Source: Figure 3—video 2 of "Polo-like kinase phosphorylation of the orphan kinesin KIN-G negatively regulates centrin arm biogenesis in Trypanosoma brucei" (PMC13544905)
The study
The authors ask whether the Polo-like kinase TbPLK phosphorylates KIN-G, a plus end-directed microtubule motor found at the centrin arm of this parasite, and whether phosphorylation affects the motor's activity and its function in cells.

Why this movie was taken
It is one of a set of cell-free assays comparing wild-type KIN-G with point mutants. Here the protein is KIN-G T301D, in which Thr301, within a microtubule-binding motif of the motor domain, is replaced by aspartate to imitate phosphorylation. Purified recombinant protein was settled on a glass coverslip in a flow chamber, then rhodamine-labelled microtubules (porcine brain tubulin, taxol-stabilised; red) were added with ATP. After 2 min of incubation, the chamber was imaged on a confocal microscope, one image every 5 s. There are no cells; the motor protein itself is not labelled. Single panel, label T301D at lower left, clock at upper left, apparently min:s, from 02:05 to 06:30. Scale bar 10 µm according to the caption.

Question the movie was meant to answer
Do microtubules attach to the surface coated with this KIN-G mutant, and if any do, do they move?

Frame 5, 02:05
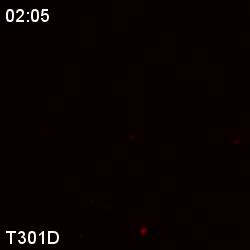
The system is a gliding assay reduced to motor, track and fuel. KIN-G T301D should coat the coverslip, with taxol-stabilised rhodamine microtubules and ATP in the solution above. In assays with other kinesins, surface-bound motor heads catch microtubules from solution and step along them using ATP hydrolysis. Because the motors are anchored, a plus end-directed kinesin pushes each filament with its minus end leading. Capture therefore comes before gliding, and each can fail separately: a motor that binds but cannot step would leave microtubules stuck and still. The aspartate at Thr301 puts a negative charge in a microtubule-binding motif. Tubulin's surface is strongly acidic, so the charge could plausibly weaken binding by repulsion; mimicking a phosphate is the purpose of the substitution, but the match is only approximate.

After two minutes of incubation, almost no labelled tubulin lies in focus near the coated glass: one compact bright spot and a few very faint specks, with no recognisable filament. None of the roughly ten compact particles seen at 02:00 keeps its place 5 s later, so they are probably free tubulin aggregates or short fragments. In the wild-type movie of the same set, about ten filaments already lie on the glass at 02:00. This fits poor capture by the mutant, but the motor is unlabelled, so sparse coating or inactive protein would look the same.

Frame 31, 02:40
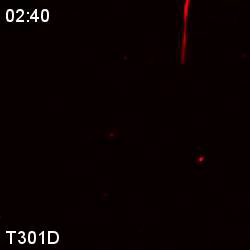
The coverslip coated with T301D is still not retaining small tubulin particles, but one long microtubule, or possibly a bundle, has now come into the focal plane. The compact spots sit in a different place in almost every image, as expected for short fragments or aggregates moving through solution. Two dim, blurred, elongated objects at 02:10, possibly short filaments above focus, are gone by 02:15.

The long filament is absent at 02:25; its end enters from the field edge at 02:30 and advances by a little under a tenth of the field width in each of the next two 5 s intervals, nearly along its own axis. Steady lengthwise advance is what gliding on anchored motors would look like, so some T301D may still bind and step. But the pace counts against it: in the wild-type movie, gliding filaments typically cover about half that distance per image, and an impaired motor should not be faster. Drift or flow could carry a free filament the same way, or more of its length could be settling into focus, and its fainter end at 02:40 may be slightly out of focus. A steady, track-like path would favour gliding, whereas sideways swinging or loss would favour a free filament.

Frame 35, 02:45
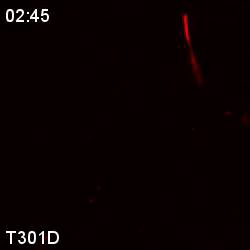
The long microtubule now behaves more like a filament loose in solution than one held along its length by T301D motors. Its whole length is in view, a little over a quarter of the field width. Its front has moved further in but has also swung sideways, so the filament crosses its 02:40 line instead of following it. The front half is bent away from the rear, dim and broadened, which suggests it has tilted out of the focal plane, away from where the motors should be.

On a well-coated gliding surface, successive motors usually keep the filament near the glass, and its rear follows the front's path; only a short leading tip swings free. Here more than half the length has left the line, so thermal motion plus drift is the likelier cause. The sharper rear could still be touching a few motors, so brief, weak binding is not excluded. The small particles have again changed places, showing no stable capture.

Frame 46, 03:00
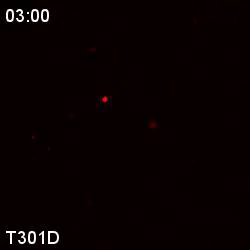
The T301D surface has failed to keep the long microtubule, and the loss was quick: 5 s after its whole length was in view, only a short, blurred object remains at 02:50, where its rear end had been, and by 02:55 that is gone too. This is the loss I said would favour a free filament, and thermal motion or flow probably carried it out of the focal plane. The blurred remnant could be the rear lingering near the glass while the rest tilted away, which would mean a brief hold without advance, or it could be an unrelated particle. Gliding is a poor explanation, because at its earlier advance of about a tenth of the field width in 5 s, most of its length should still have been visible on the same heading at 02:50. Taxol-stabilised microtubules would not be expected to depolymerise this quickly. Any contact with motors was therefore too weak or brief to hold it.

No compact tubulin particle is visible at 02:55, so those at 03:00 are new arrivals or returns, one sharp and bright, another dim and broadened as if above or below focus. One faint particle lies where specks also sat at 02:00 and 02:35, so a sticky site is possible, though it is empty in between. This fits impaired capture by T301D, although the unlabelled coating remains unverified.

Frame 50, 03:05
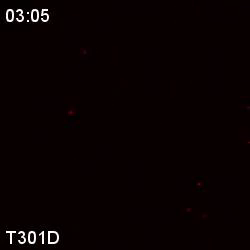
The T301D surface again captures no filament, and tubulin particles keep passing through the focal plane. The brightest particle and the broad, out-of-focus one at 03:00 have both gone from their places 5 s later, while several faint particles appear in parts of the field that were empty, two of them at its edge. Free particles a few hundred nanometres across would typically diffuse several micrometres in 5 s, enough to cross a thin confocal section, so no motor activity is needed and individual particles cannot be followed from image to image.

One spot lies very near a faint 03:00 speck but is brighter and slightly displaced. It could be a loosely tethered fragment or a chance arrival.

The missing step still appears to be capture: microtubules bound by motors that cannot step should remain as stationary filaments, and none do. The wild-type movie of this set holds filaments throughout, some still and some gliding, so the assay itself works; whether this surface carries as much active motor is not shown.

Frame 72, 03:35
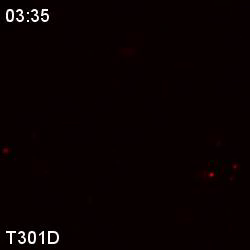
T301D still builds up no bound microtubules, 90 s after the first image. Slow but stable capture should leave a growing population of filaments on the glass, so any attachment must be very rare or end within seconds.

The nearest thing to a filament is a short, blurred, elongated object at 03:20, roughly a twentieth of the field long. It could be a short microtubule tilted through the focal plane or a particle smeared by its own motion, and by 03:25 it is gone. A bright compact spot then lies nearby, perhaps the same object turned end-on, but its identity cannot be traced.

At 03:35, two particles lie near where a pair sat at 03:20, yet that area was empty at 03:25, which fits repeated visits from solution better than tethering. The 03:05 spot I thought might be tethered had no counterpart at 03:10, so a chance arrival is likelier. With no retained filament, motor stepping remains untested here.

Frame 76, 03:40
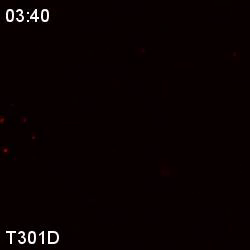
T301D still retains no filament, but one compact tubulin particle near the field edge is now a candidate for brief attachment. It lies in the same place as at 03:35, within what the image can resolve, and has become sharper and brighter, as if it had settled closer to the focal plane. A fainter particle nearby lies where specks were also seen at 02:00, 02:35, 03:00 and, barely, 03:35; so many returns to one point are unlikely to be chance and suggest a place on the glass that binds particles weakly. A few motors holding short fragments could do this, but so could nonspecific sticking. Persistence over the next images would favour attachment. Because the edge particle has not moved, it gives no sign of motor stepping.

Elsewhere the particles still behave as if free. The whole group on the opposite side is gone within 5 s, with only a diffuse, out-of-focus glow some distance away, while new particles appear near the candidate. Any binding by this surface therefore remains rare, unlike the wild-type surface, where most compact particles keep their places between images.

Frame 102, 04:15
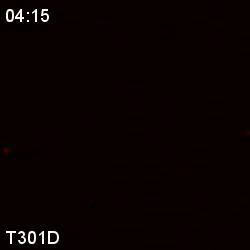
The surface coated with T301D has now held one compact tubulin particle for at least 40 s, so the attachment I proposed at 03:40 is very likely real. The particle near the field edge appears at the same spot in every image, and a free one would have diffused away within seconds. Its brightness varies, perhaps because it rocks through focus on a loose tether. It has not measurably moved despite the supplied ATP, so it shows no sign of gliding. Nonspecific sticking to the glass, or to inactive protein, explains this at least as well as motor binding, and no filament can be resolved in it. Two fainter specks nearby come and go at nearly fixed places, so they might be weakly tethered.

All other particles change places between images, as expected in solution, and by 04:15 few remain in focus. A short, blurred streak at the opposite edge could be a filament end or a smeared particle. After 130 s of imaging, T301D still has no stably bound microtubule.

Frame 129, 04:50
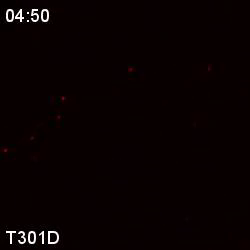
The T301D surface still captures no microtubule, although another one reached the focal plane. At 04:30 a straight, bright filament end projects in from the field edge, and by 04:35 it is gone. No filament lies there at 04:25, so contact, if any, ended within seconds. Stable capture would have left it in place, so a free filament passing through focus is likelier, although one image cannot exclude brief gliding out of the field.

The compact particle near the opposite edge is less steadily held than I described: it is missing at 04:45 and back at its old spot by 04:50. It may swing on a loose tether, or another particle may have reached the same sticky site. A fainter nearby speck recurs at one place four times, including at 04:45, suggesting a second weak attachment and arguing against a general focus shift. Neither site shows progressive movement, and nonspecific sticking remains possible. The other particles near them at 04:50 are new arrivals, still probably free.

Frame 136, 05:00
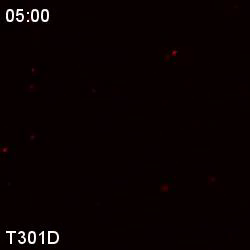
T301D still captures no filament, but the two weak attachment sites near the field edge are now better supported. The compact tubulin particle at the edge and its fainter neighbour are both present at 04:50, 04:55 and 05:00, each within about one spot width of its earlier place. Two particles holding position together are unlikely to be chance arrivals from solution. Neither advances despite the supplied ATP, so they show retention without gliding. A few motors could be holding them, but so could nonspecific sticking to glass or inactive protein, and their identity as microtubules is unresolved.

All the other particles behave as if free. The pair beside these sites is gone by 04:55, and the particles in focus at 05:00 occupy new places. One bright new spot has a dimmer companion, which could be two particles, a short tilted fragment or one object moving during the scan. Lasting binding therefore remains confined to a couple of small particles, too little to test stepping.

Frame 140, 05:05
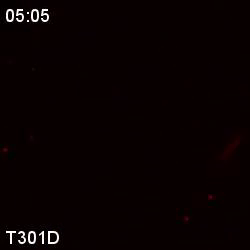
Another probable microtubule has come near the T301D surface without visibly being captured. A dim, broadened, elongated object about an eighth of the field long appears at 05:05 where nothing lay 5 s earlier. Its blur suggests a filament lying above the focal plane, or one moving during the scan. Motors on the coverslip would hold a microtubule close to the glass and in sharp focus, so it is more likely diffusing in solution, beyond the motors' reach. If it settles and stays, that would be the first filament capture; if it vanishes, it was only passing.

The two weak attachment sites near the opposite edge still hold their particles, both dimmer but not measurably displaced, so retention without gliding continues. A very faint speck also remains close to a 05:00 position, too weak to call attached. The other particles have left their places, and two sharp ones appear elsewhere, consistent with free tubulin particles.

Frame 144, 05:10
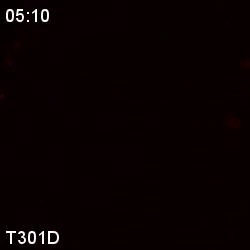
The T301D surface did not capture the probable microtubule from 05:05; by the test I set then, it was only passing. Five seconds later no elongated object remains there. A rounded, diffuse glow lies about a tenth of the field away, possibly the same filament turned end-on above the focal plane, or another particle. Motor-held microtubules should stay flat and sharp against the glass.

Both weak attachment sites near the opposite edge are now empty as well. The particles may have detached together by chance, which would mean even this retention was reversible. However, everything still visible is dim or blurred, so a small focus shift could hide attached particles. Their return to the same places would favour focus or loose tethering; continued absence would favour release.

A dim particle near that edge almost matches a faint 05:05 speck, but one match is weak evidence of attachment. The two sharp particles at 05:05 have gone, as expected if free. No gliding is visible.

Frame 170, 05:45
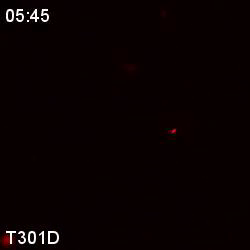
T301D still captures no microtubule, and the surface now seems to have lost the weak hold it had on the pair of tubulin particles near the edge. From 05:15 to 05:45 both of their places stay empty. Sharp particles are back in focus by 05:15, so a lasting focus shift does not explain the pair's absence, and release is now likelier. Whatever held them, motors or sticky glass, was therefore probably reversible.

Only one other particle keeps its place between consecutive images: faint at 05:30, it is sharper at the same spot, within about its own width, at 05:35 and gone by 05:40. That could be a hold of a few seconds or a chance return. Another particle at 05:30 lies close to a 05:15 position, but that area is empty at 05:20, so a chance visit is likelier than tethering. At 05:45 a bright, slightly elongated object appears where nothing lay 5 s earlier; it could be a short microtubule fragment or a particle moving during the scan. The remaining turnover fits diffusion in solution, without gliding. With no filament held, stepping remains untested.

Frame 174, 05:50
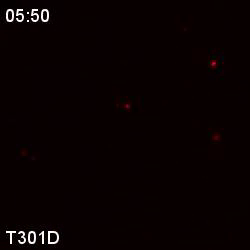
T301D still holds neither a microtubule nor, over this interval, any tubulin particle. Everything visible at 05:45 has left its place by 05:50, including the bright, slightly elongated object and the spot at the field edge. About half a dozen compact particles now occupy places that were empty 5 s earlier, none closer than roughly a tenth of the field width to an earlier one. The elongated object therefore gives no evidence of capture, and because compression cuts its outline off squarely, its shape was weak evidence for a microtubule fragment.

Two of the new particles are sharp while another is broader and dimmer, as expected if they lie at different heights in solution instead of all resting on the coated glass. Diffusion, perhaps with some flow, explains this exchange without motor activity. A dim pair near one edge could be newly tethered, but only persistence would show that. Stepping remains untested.

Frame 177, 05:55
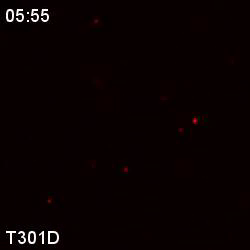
T301D still captures no microtubule, and the dim pair of tubulin particles I wondered about at 05:50 was not tethered: both have left their places near the edge 5 s later. None of the other particles stays put either. About nine compact particles, several very faint, now occupy new positions, the closest still well over a spot width from any earlier one.

The particles' arrangement has also changed, with no single shift carrying the old pattern onto the new. That argues against attached particles merely displaced by stage drift, and fits independent diffusion in solution, perhaps with some flow. More particles are visible than at 05:50, but this is not surface accumulation, because none has been retained; more have probably just wandered into the focal plane. The two neighbouring bright spots are separate particles with no filament visible between them. With nothing held on the coverslip, ATP-driven stepping remains untested.

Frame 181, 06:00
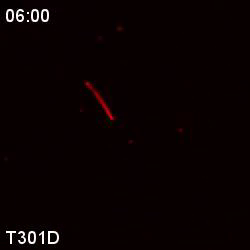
The T301D surface now has its best candidate for filament capture, but one image cannot show that it holds. A sharp, gently curved microtubule, or possibly a bundle, nearly a fifth of the field long, lies well inside the field where no filament was visible 5 s earlier. It probably settled from solution: gliding in from the nearest edge would mean crossing about a third of the field in 5 s. Its whole length is in focus, so it lies nearly flat, as a motor-held filament would, but a free one can pass through that orientation. Its slight bend could reflect uneven attachment, flow or movement during the scan. Staying put would favour capture, lengthwise advance gliding, and loss a passing visit.

One dim particle nearly matches its 05:55 place, so it may be tethered, although compression could have carried over part of its image. The other particles have moved or gone, as expected if free.

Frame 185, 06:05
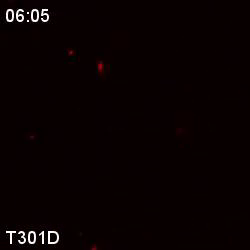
The T301D surface did not keep its best capture candidate: the curved microtubule seen lying flat at 06:00 is gone 5 s later, so by the test I set then it was a passing visit. Gliding does not explain the loss, because the filament lay well inside the field and would have had to travel more than half the field width along its axis to leave in one interval. Thermal motion probably carried it out of focus, with any motor contact too weak or brief to resist.

A short, bright, elongated object now sits just to the side of the filament's former upper end, off its axis. It could be the same microtubule tilted steeply through the focal plane, or a separate fragment, and its blocky outline is partly compression.

One particle on the far side keeps the place it has had since 05:55 but is dimmer and broader; it may be loosely tethered, or partly carried over by compression. Another now occupies the weak site that the edge particle's fainter neighbour used until 05:05, empty for the past minute. That suggests the site itself can rebind tubulin particles. The others have moved or gone, as expected if free. ATP-driven stepping remains untested.

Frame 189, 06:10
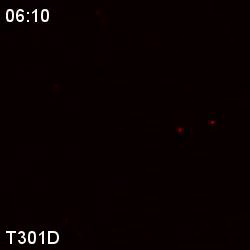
T301D now probably holds one compact tubulin particle, while still retaining no microtubule. The particle on the far side, in the same place since 05:55, is there again at 06:10, displaced by less than its own width. It has become sharper and brighter, so leftover compressed image cannot account for it, contrary to one option I gave at 06:05. A loose tether that lets it rock through focus would fit, as at the earlier edge sites, although a chance return is not excluded. It does not advance despite the ATP, and nonspecific sticking explains this as well as motor binding does.

The short, elongated object has vanished within 5 s, so whether it was the curved microtubule tilted on end or a separate fragment, the surface did not keep it. The other particles have also left, including the one at the weak site near the edge, and a sharp newcomer beside the held particle is probably free unless it persists. Filament capture remains the missing step, leaving stepping untested.

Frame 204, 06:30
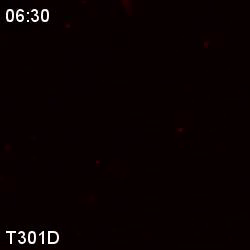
By 06:30 T301D has one small tubulin particle held and no microtubule captured. The particle on the far side stays at the same spot, within about its own width, from 05:55 through 06:30. Thirty-five seconds of retention makes the chance return I allowed at 06:10 unlikely. It dims after 06:10 but never advances despite the ATP, so a loose tether is plausible; nonspecific sticking explains it as well as motor binding.

Its sharp neighbour was free, gone by 06:15. A second particle at 06:30 nearly matches a 06:15 position, but that place is empty at 06:25, so tethering is doubtful. Most others keep exchanging with solution. The broad, blurred object at the field edge could be a filament end above focus, with no sign of capture.

Over about four and a half minutes, filaments visited but none stayed or clearly glided. That fits weakened microtubule binding by the phosphomimetic, leaving stepping untested. The wild-type and T301A movies of this set both hold and move filaments over the same clock time, which points to the aspartate, but equal coating with active protein is still not shown.

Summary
In a gliding assay, surface-bound kinesin must capture a microtubule before ATP-driven steps can push it. Here the coverslip should carry KIN-G T301D, but the motor is unlabelled, so its density and activity cannot be seen. The aspartate could plausibly weaken binding to tubulin's acidic surface.

At 02:00–02:05 the surface had no recognisable filament. A long microtubule, or possibly a bundle, entered at 02:30, advanced a little under a tenth of the field width per image, swung sideways at 02:45 and was gone at 02:50, apart from a blurred remnant by its former rear. A filament end appeared at 04:30 and was gone at 04:35. A blurred probable filament passed at 05:05, and a sharp curved one lay in focus at 06:00 but was gone at 06:05. Most compact tubulin particles changed places every 5 s, as expected in solution. A few stayed or recurred at fixed places: near one edge from 03:35 to 05:05 (missing only at 04:45), at a fainter site beside it on and off from 02:00 to 06:05, and on the far side from 05:55 to 06:55 (missing at 06:35). None advanced, and no filaments had accumulated when the recording stopped at 07:00.

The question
Microtubules did not attach stably to this T301D surface, and none clearly glided. The movie is clear on the lack of lasting capture in this field. The best evidence is the long filament's sideways swing and loss (02:45–02:50) and the curved filament's disappearance (06:00–06:05). The first filament's steady advance was about twice the typical gliding step in the wild-type movie, so drift or flow is likelier than motor-driven movement. Contacts shorter than the 5 s interval could have been missed. Some small particles stayed, but may not be microtubules or motor-bound.

The comparison movies support impaired capture: wild-type KIN-G, T301A and T284D surfaces show about six to eleven elongated microtubule objects per image on average, many of them gliding. That T301A still works suggests the added charge, not loss of the threonine, is the problem. A phosphomimetic in another kinesin motor domain, KIF5C S176D, also associates weakly with microtubules (PMC4791394). On mechanism the answer remains partial: without retained filaments stepping is untested, and equal coating with folded, active T301D is not shown.

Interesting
1. Particles return to the same sites. The edge site was occupied in 18 of 19 images from 03:35 to 05:05, its neighbour in about 15 images from 02:00 to 06:05, including after a minute's absence, and the far site in 12 of 13 from 05:55. Chance cannot explain this; loose tethers or rebinding at sticky patches could. Confidence is high for recurrence, low for cause. Test with labelled motor, a motor-free surface and faster imaging.

2. Some filaments approach the surface without staying. The flat, in-focus filament at 06:00 suggests that access is not the only limit; contact may be too weak or brief. Confidence is moderate, since its height is unknown. Test with total internal reflection imaging, dwell times with AMP-PNP or no nucleotide, and varied salt.

3. Compact tubulin particles greatly outnumber filaments, but this is not peculiar to T301D: they outnumber filaments on wild type too, and may be aggregates or sheared fragments already in the stock. What differs is retention. About a tenth of T301D particles are in place 5 s later, against about six in ten on wild type, and far fewer are in view. Wild-type motors may be holding fragments that T301D cannot, or that surface may simply be stickier. Confidence is high for the difference, low for cause. Test with the same stock on a motor-free surface.

